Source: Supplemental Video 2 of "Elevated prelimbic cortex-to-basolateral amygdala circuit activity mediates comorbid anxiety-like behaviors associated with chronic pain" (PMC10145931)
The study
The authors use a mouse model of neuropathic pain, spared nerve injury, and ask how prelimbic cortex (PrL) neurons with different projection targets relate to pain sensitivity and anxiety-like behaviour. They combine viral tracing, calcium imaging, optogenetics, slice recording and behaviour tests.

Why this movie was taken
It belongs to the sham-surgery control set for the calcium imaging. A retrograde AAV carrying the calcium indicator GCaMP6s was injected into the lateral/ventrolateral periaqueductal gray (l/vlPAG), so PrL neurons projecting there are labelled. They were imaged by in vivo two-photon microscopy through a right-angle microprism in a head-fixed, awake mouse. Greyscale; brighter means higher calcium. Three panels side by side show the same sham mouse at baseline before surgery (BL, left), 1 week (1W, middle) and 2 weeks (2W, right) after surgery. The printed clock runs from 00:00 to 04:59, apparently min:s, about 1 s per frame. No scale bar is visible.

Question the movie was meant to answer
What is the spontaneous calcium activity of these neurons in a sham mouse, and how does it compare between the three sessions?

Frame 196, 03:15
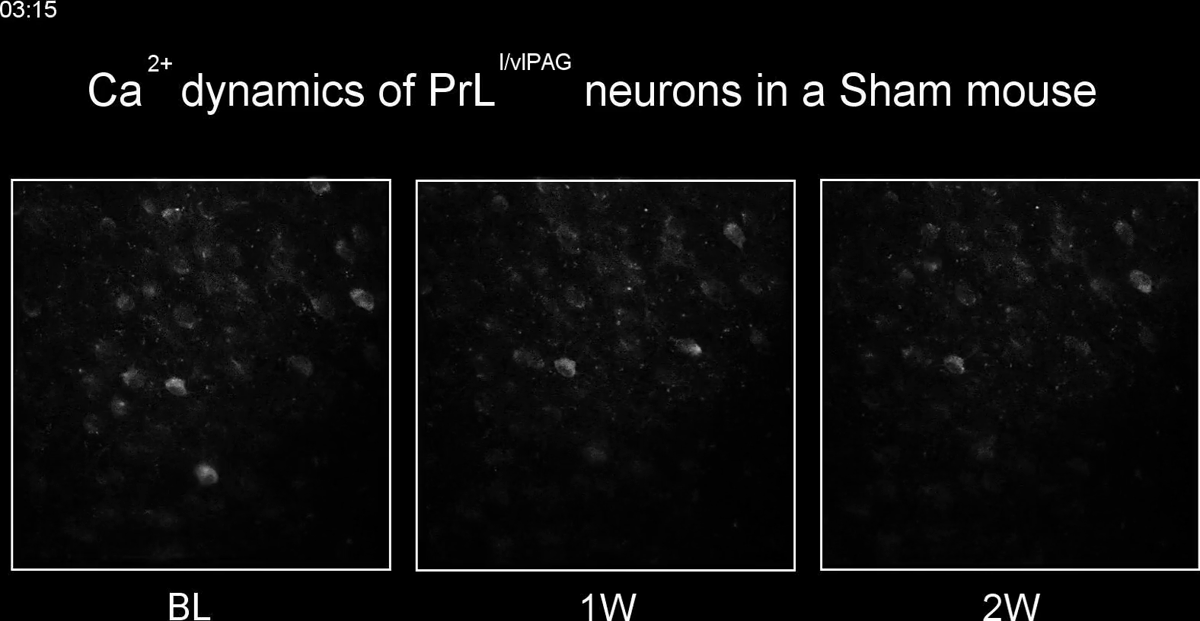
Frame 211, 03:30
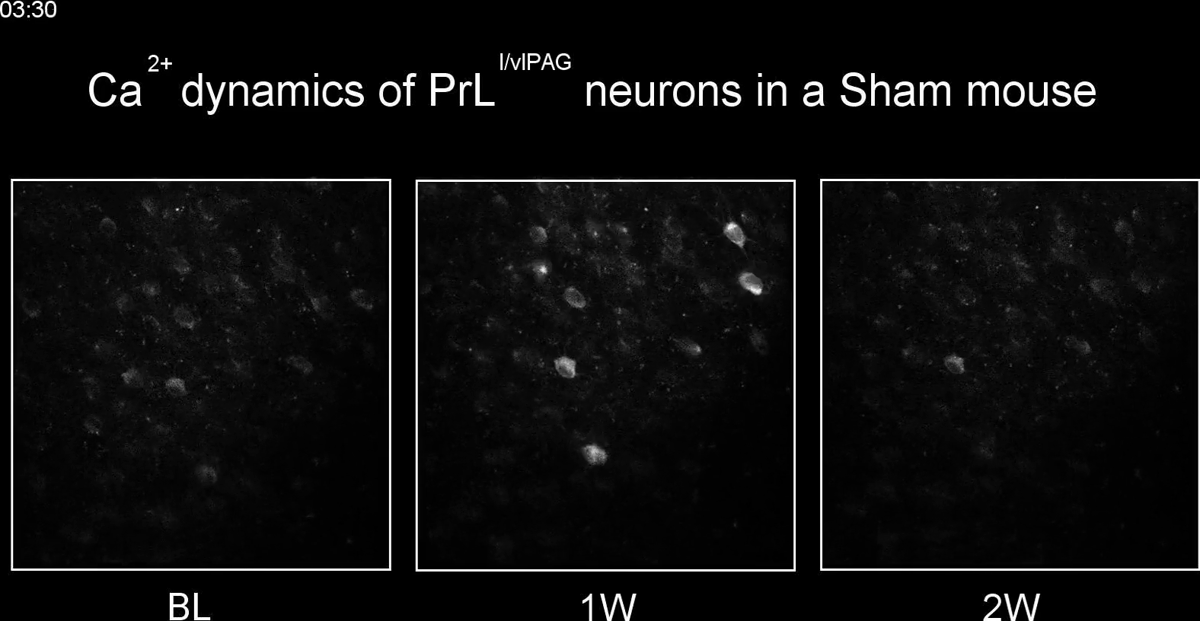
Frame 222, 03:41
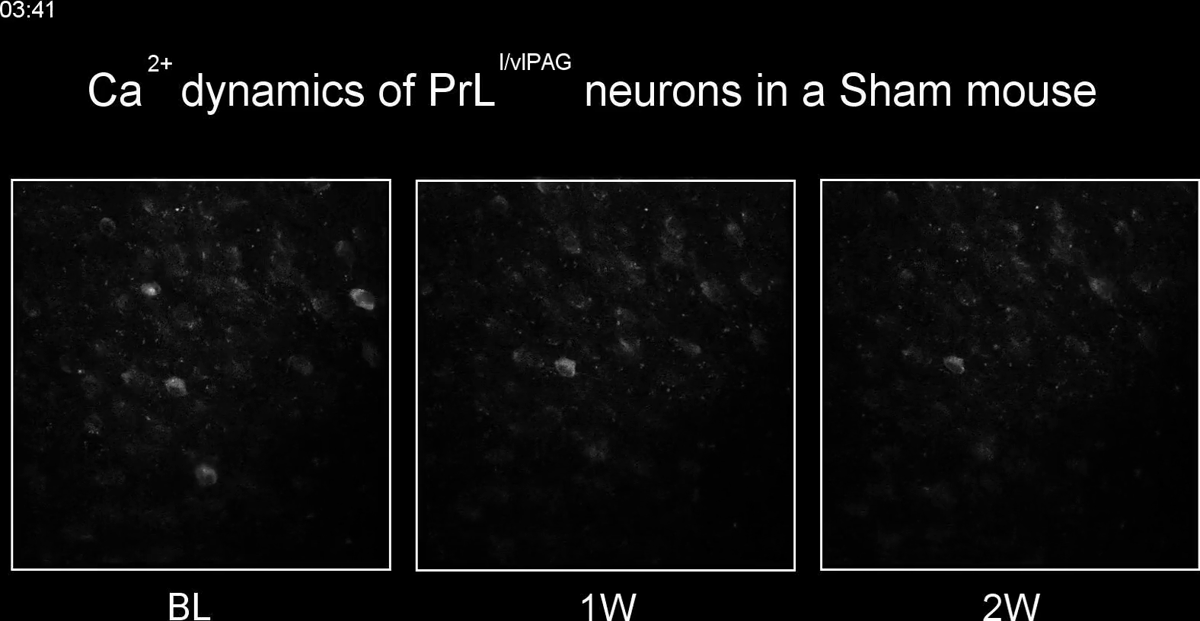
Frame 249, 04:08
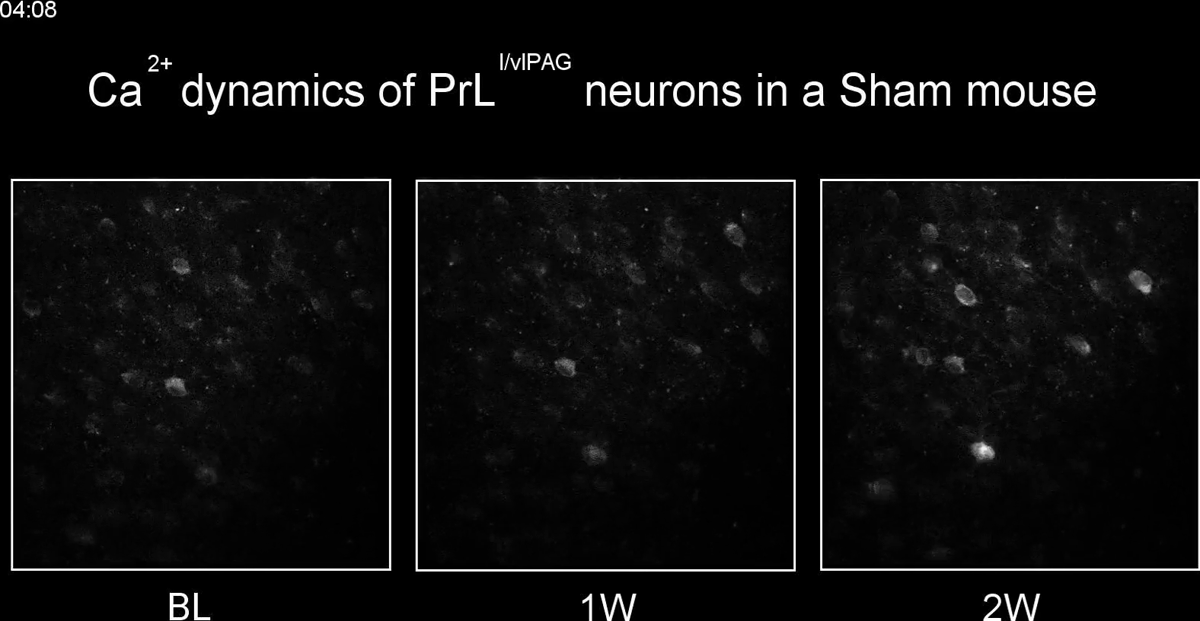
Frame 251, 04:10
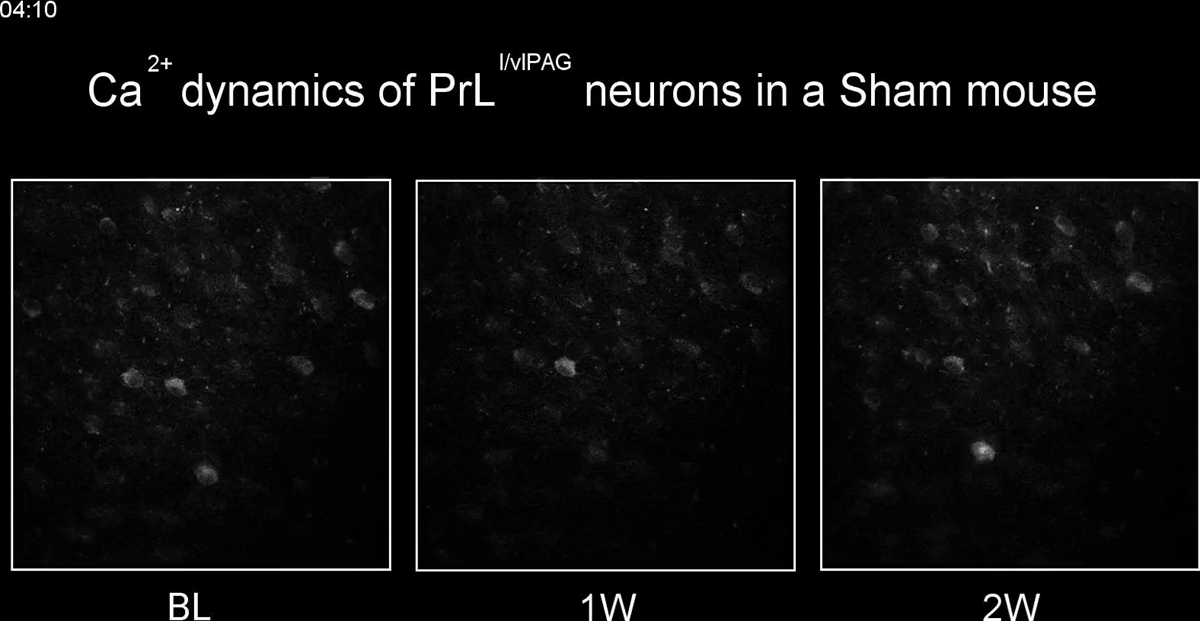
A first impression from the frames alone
A loosely coupled ensemble persists for weeks in uninjured mice. Seen: the position-matched cells are co-active at BL 03:41, 1W 03:30 and 2W 04:08, with members also firing alone. The earlier analysis in the notes reports correlations of about 0.4-0.8 in each session that exceed time-shifted traces. The background describes the cells only by projection target and does not predict functional subgroups within it. Inference: stable shared input, or direct connections, divides the l/vlPAG-projecting population. If so, injury might alter the ensemble rather than the average rate.

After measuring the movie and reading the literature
Same prefrontal cells fire together for weeks
In one uninjured mouse, the same prefrontal cells that send fibres to the brain's pain-control centre tended to light up together in three recordings over about two to three weeks, much as already known in visual cortex, but the film cannot say whether wiring, shared input or the animal's state is the cause.

First, what cannot be shown: there is no behavioural record, no stimulation and only one frame per second, so the cause of the co-activity is untested; and only one sham mouse of this projection class is filmed.

The reader saw three cells lighting together in all three sessions and proposed a weeks-long ensemble. The observation holds. The panels show one field, and the cells match by their surroundings. All 3 of 3 pairs correlate at 0.40-0.75 in 3 of 3 sessions, above every time-shifted version, while a typical pair sits near 0.03. Members also fire alone. Motion, focus, neuropil and single large events do not explain it.

The trio is not a closed group. At least four other profiles belong, and frames 211 and 249 are the largest population events of their sessions. With the population average removed, the peripheral and small cells stay linked (0.50-0.62), but the deep cell's links fall to between -0.06 and 0.17. The small object is probably a soma: its footprint is 260-273 pixels in each session, though smaller than its partners.

Counting the whole field gives the fairer statement. Among 24 soma-sized regions, 43 of 258 distant pairs, involving 15 regions, are coupled in all three sessions; 0.03 would be expected by chance. The pattern of correlations resembles itself between sessions (0.55-0.63, limits 0.21-0.25), and still does without the trio (0.36-0.43). The sham PrL-BLA mouse shows the same (24 soma-sized regions, 0.36-0.48), so this is not special to the l/vlPAG class. The two injury movies have too few re-identified cells to judge.

What produces it? Removing two shared components takes away most of the stability (0.08-0.22, one comparison not significant). That favours one or two shared drives recruiting the same cells repeatedly, and speaks against many separate subgroups. Arousal or movement is a natural candidate, but regressing residual motion changes little and motion tuning is only weakly stable, so it remains a guess. Direct connection is untested.

The paper reports each cell's integrated activity and peak, and stable averages in sham mice; it does not ask which cells fire together. Weeks-long spontaneous ensembles are established in mouse visual cortex (PMC8376248), and stable tuning over days in prefrontal cortex (PMC10783789). What is left as new is the same phenomenon in PAG-projecting prelimbic cells in one mouse: a new case of a known kind, and a reason to reanalyse the authors' four sham and five injured mice by subgroup.

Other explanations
(a) Movement or focus artefact, 0.04. For: deep correlates with residual motion 0.30/0.12/0.46, small 0.28/0.08/0.34. Against: shifts <=0.2 px, static puncta do not follow the cells (r -0.17 to 0.08), correlations survive regression, same-scan-row regions have median r only 0.03-0.17.

(b) Neuropil or scattered light, 0.02. Against: cells about 190-230 px apart, no dependence on subtraction.

(c) Small upper object is a process of another cell, 0.06. For: compact bright spot in 1W and 2W; r 0.60-0.72 with ROI 14, 37 px away. Against: its coactive footprint is 260-273 px in all sessions, against 412-454 for the two large somata; ring-like profile at BL; independent events.

(d) Population-wide events only. Largely right for the deep cell; not enough for peripheral-small.

(e) Stable movement or arousal tuning. Not excluded, but not positively shown.

(f) Monosynaptic coupling, about 0.1; peripheral-small peaks at lag 0, uninformative at 1 Hz.

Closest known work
PMC8376248 (opened), nearest: V1 layer 2/3, awake two-photon; about half or more of spontaneous ensembles persist, up to 46 days, with about 68% of their cells kept. Same: spontaneous co-activity of matched cells lasting weeks. Differs: area, layer, no projection label. Left as new: the same phenomenon in PrL cells labelled from l/vlPAG, in one mouse.

PMC10783789 (opened): mPFC cells keep threat and movement tuning over 9 days. Same area, stable functional identity; differs: one-photon, threat tuning, not spontaneous pair structure.

PMC10558457 (opened): microprism two-photon of dmPFC including PL; co-activity and functional connectivity increase in an ensemble after fear learning. Same method and area; differs: learning-driven change, adjacent days, no projection label.

PMC7325111 (abstract only): amygdala input to PL-to-PAG cells in slices after nerve injury; no ensembles.

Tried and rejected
Tested and not sufficient: motion, row-limited motion, focus change, neuropil, single events, halves of the session, busiest frames, frozen frames, neurite-sized regions. Came out against the reader: the trio is not a closed unit; the deep cell's link goes with the population mean; removing two shared components leaves little matrix stability (1W-2W not significant), against several independent subgroups. Came out against my own first account: motion tuning is only weakly stable and regressing it changes little. Not possible: sham versus SNI comparison, more sham mice.

